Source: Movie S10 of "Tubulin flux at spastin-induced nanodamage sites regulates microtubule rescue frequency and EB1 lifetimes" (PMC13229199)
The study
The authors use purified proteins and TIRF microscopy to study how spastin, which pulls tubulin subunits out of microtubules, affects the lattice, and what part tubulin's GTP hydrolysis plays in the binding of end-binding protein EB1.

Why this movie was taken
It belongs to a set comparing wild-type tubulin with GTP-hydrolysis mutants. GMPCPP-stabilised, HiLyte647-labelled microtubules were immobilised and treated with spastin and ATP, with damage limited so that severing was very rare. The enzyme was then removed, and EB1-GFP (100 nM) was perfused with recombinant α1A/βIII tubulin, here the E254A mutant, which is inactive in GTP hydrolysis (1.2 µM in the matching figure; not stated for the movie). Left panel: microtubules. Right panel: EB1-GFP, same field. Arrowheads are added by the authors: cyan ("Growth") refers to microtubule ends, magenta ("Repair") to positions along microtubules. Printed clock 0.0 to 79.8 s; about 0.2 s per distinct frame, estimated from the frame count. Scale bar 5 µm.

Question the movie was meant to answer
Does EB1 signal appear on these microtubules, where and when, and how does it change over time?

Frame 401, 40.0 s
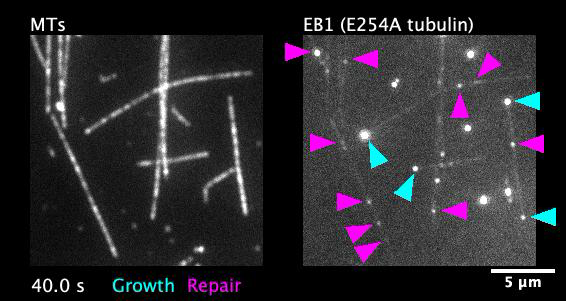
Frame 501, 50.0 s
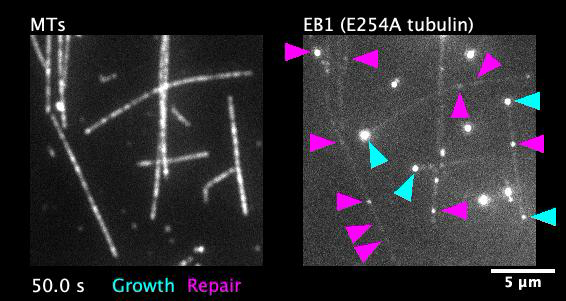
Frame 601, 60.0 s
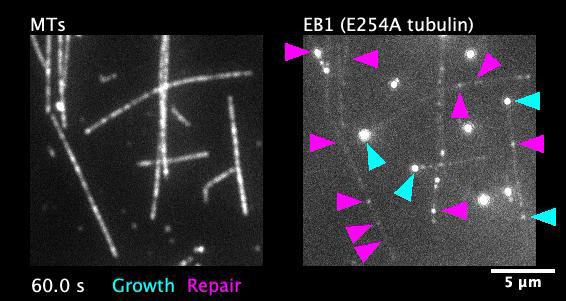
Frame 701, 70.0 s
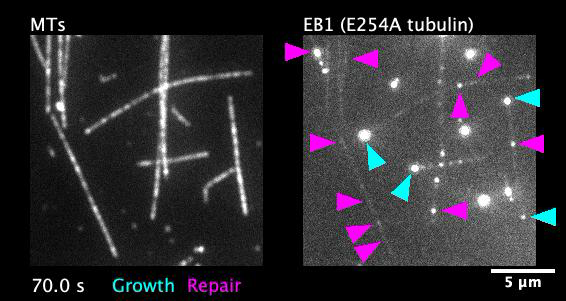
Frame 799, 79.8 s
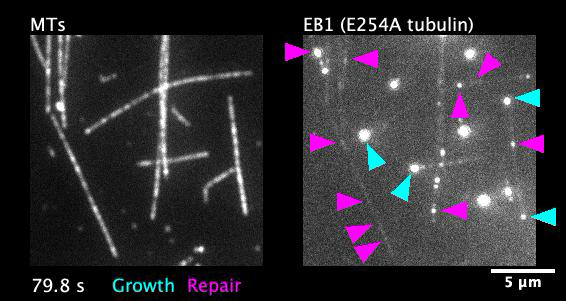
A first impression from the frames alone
The EB1-capped tip seems to swing about a second EB1 site on its own shaft, as if that site were a hinge. Seen: the bright tip spot flips between two positions about 0.4 µm apart (displaced at 68.4 and 70.0 s, back at 70.6 s, displaced again at 72.8 s and from 75.2 s to the end). At 43.2 s it is already elongated and shifted part-way toward the second position, an earlier excursion that the notes missed. A weak second EB1 spot emerges on the same seed from about 52-60 s, roughly 0.9 µm from the tip, and is clearest in the last 15 s. By my reading of the close-ups it stays within about 0.1 µm while the tip flips, and the distance between the spots stays nearly constant, so the line joining them turns by roughly 30 degrees. If the whole seed pivoted about its far end, the second spot should move about 0.2 µm the same way, and it does not seem to. Inference: spastin may have left a compliant wall there, so that the distal half bends about a damage site that EB1 marks. EB1 might mark an open or refilled gap, or bending might expose sites. The displaced state also becomes commoner late, perhaps as the joint weakens or the tip finds a new surface contact. Alternatives: an anchor near that site, or two nearby objects exchanging brightness.

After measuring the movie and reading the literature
EB1-tipped seed swivels on an unmarked pivot
One short, glass-attached microtubule swings its EB1-bright tip back and forth by about 33 degrees, but a second EB1 spot on its shaft moves the opposite way in every switch, so that spot is not the hinge and the motion looks like ordinary swivelling near a surface anchor, although the shaft itself was not imaged live.

What could not be tested comes first. The microtubule panel is a single repeated image, the far half of this seed is too faint in EB1 and mostly under an arrowhead, and there is no undamaged movie. Everything below concerns one seed.

The short oblique seed carries a bright EB1 spot at its lower-right end (registration). The first reader said this tip swings while a second EB1 site, halfway back, stays still and acts as a hinge.

The swing is real. After a partial excursion at 43 s, the tip flips between two positions 0.39 um apart from 68 s, with five switches, and ends in the displaced state. Other bright spots show no such jump. The line joining the two EB1 spots turns about 33 degrees.

The hinge claim fails. In 15 frames where the arrowhead drops out, the second spot moves 1.5 px (0.12 um) opposite to the tip, with that sign in 8 of 8 displaced frames. A stationary synthetic spot planted in the same frames shifts by 0.05 px. With arrow-covered frames included, the second spot's x-position reverses in the counter-direction at 5 of 5 switches, whereas a planted fixed spot stays at 459.33 versus 459.35. The contrast is weakest for the first switch. The best pivot lies 0.22 um from the second spot, toward the tip.

A rod turning about an interior point is what a seed held by a surface link would do. The supplement states 1% biotinylated tubulin and NeutrAvidin attachment. That the pivot is such a link, and that a second weak contact held the tip before 68 s, are my inferences. Against strict rigidity, the spot separation rises from 11.25 to 11.75 px (about 40 nm) in the displaced state. Elastic bending over an anchor, or a weak wall beside the EB1 site, remains possible. A test for two objects exchanging light was inconclusive because the surroundings are brighter on one side in both states.

S8 and S9 gave 0 of 2 repeats, with low power. The source paper's text passages, Fig. 4, Fig. S4 and methods do not report the motion. The nearest opened paper shows laser-damaged microtubules bending at the lesion (PMC7280784); this record does not show that. What remains is a caution that EB1 spots can move with a loosely held seed. Interest is low.

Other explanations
1) Hinge exactly at the EB1 site (first reader): predicts no displacement; 1.5 px opposite to the tip was measured, injection bias 0.05 px. About 0.03.
2) Whole seed pivoting about its far end: predicts the spot to follow the tip; wrong sign in 5 of 5 switches. Under 0.02.
3) Compliant lattice about 0.2 um tipward of the EB1 site: not excluded, since the shaft is not imaged; needs extra freedom proximally to move the second spot. About 0.09.
4) Seed elastically bent over an anchor, far end fixed: compatible; about 0.25, inside the anchor family. Needs a live MT channel.
5) Two objects exchanging brightness: counter-moving partner and graded positions argue against it. A test for residual light at the vacated place gave +5.4+-1.2 counts toward A while in B, but -11.0+-2.3 toward B while in A: the upper-right side is brighter in both states, so this is background or halo skew and not clean evidence either way. About 0.05.
6) Drift, display or arrowhead artefact: argued against by control spots, arrow-free frames and injection. The tip is saturated, but clipped fit and saturated-pixel centroid agree. About 0.03.
Remaining probability: other or unknown.

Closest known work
Nearest opened: PMC7280784 (passages): laser-damaged dynamic microtubules bend more than 10 deg at the damage site, then break or straighten. Same: angular motion of a microtubule with a damaged lattice in TIRF. Differs: there the lesion is known and the bending point seen; here the turning point is not the EB1 site and no shaft is seen.
PMC8233940 (opened, passages): theory of bimodal free-end position in hinged semiflexible filaments. Same: two-state end. Differs: no microtubule data.
Abstract openings only: PMC6053307, PMC7611741, PMC13159159; none describes an EB1-marked hinge.
Left as new: only one example of an EB1-marked seed turning about an unmarked point. Searches for tethered-microtubule swivelling found no direct match; that sparsely anchored filaments swivel is established knowledge here, not a retrieved paper.

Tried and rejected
Tracing lattice EB1 on the proximal half in both states: no clear peak, no conclusion. First fit failed on bounds; in the repeat, some frames at about 340-470 locked onto the row cut at y about 119 and dim frames before 71 failed; not used. Tip brightening in state B: noisy and gradual, not a clean state effect. Residual-light test for two objects: dominated by a common asymmetry, inconclusive. The first pivot interval used assumed errors and was replaced by a frame bootstrap. Early A epoch 661-681 has a noisier centroid (459.20+-0.15) than later A epochs (458.64, 458.71), so its contrast with B is the weakest. Step search in S8 and S9: low power.

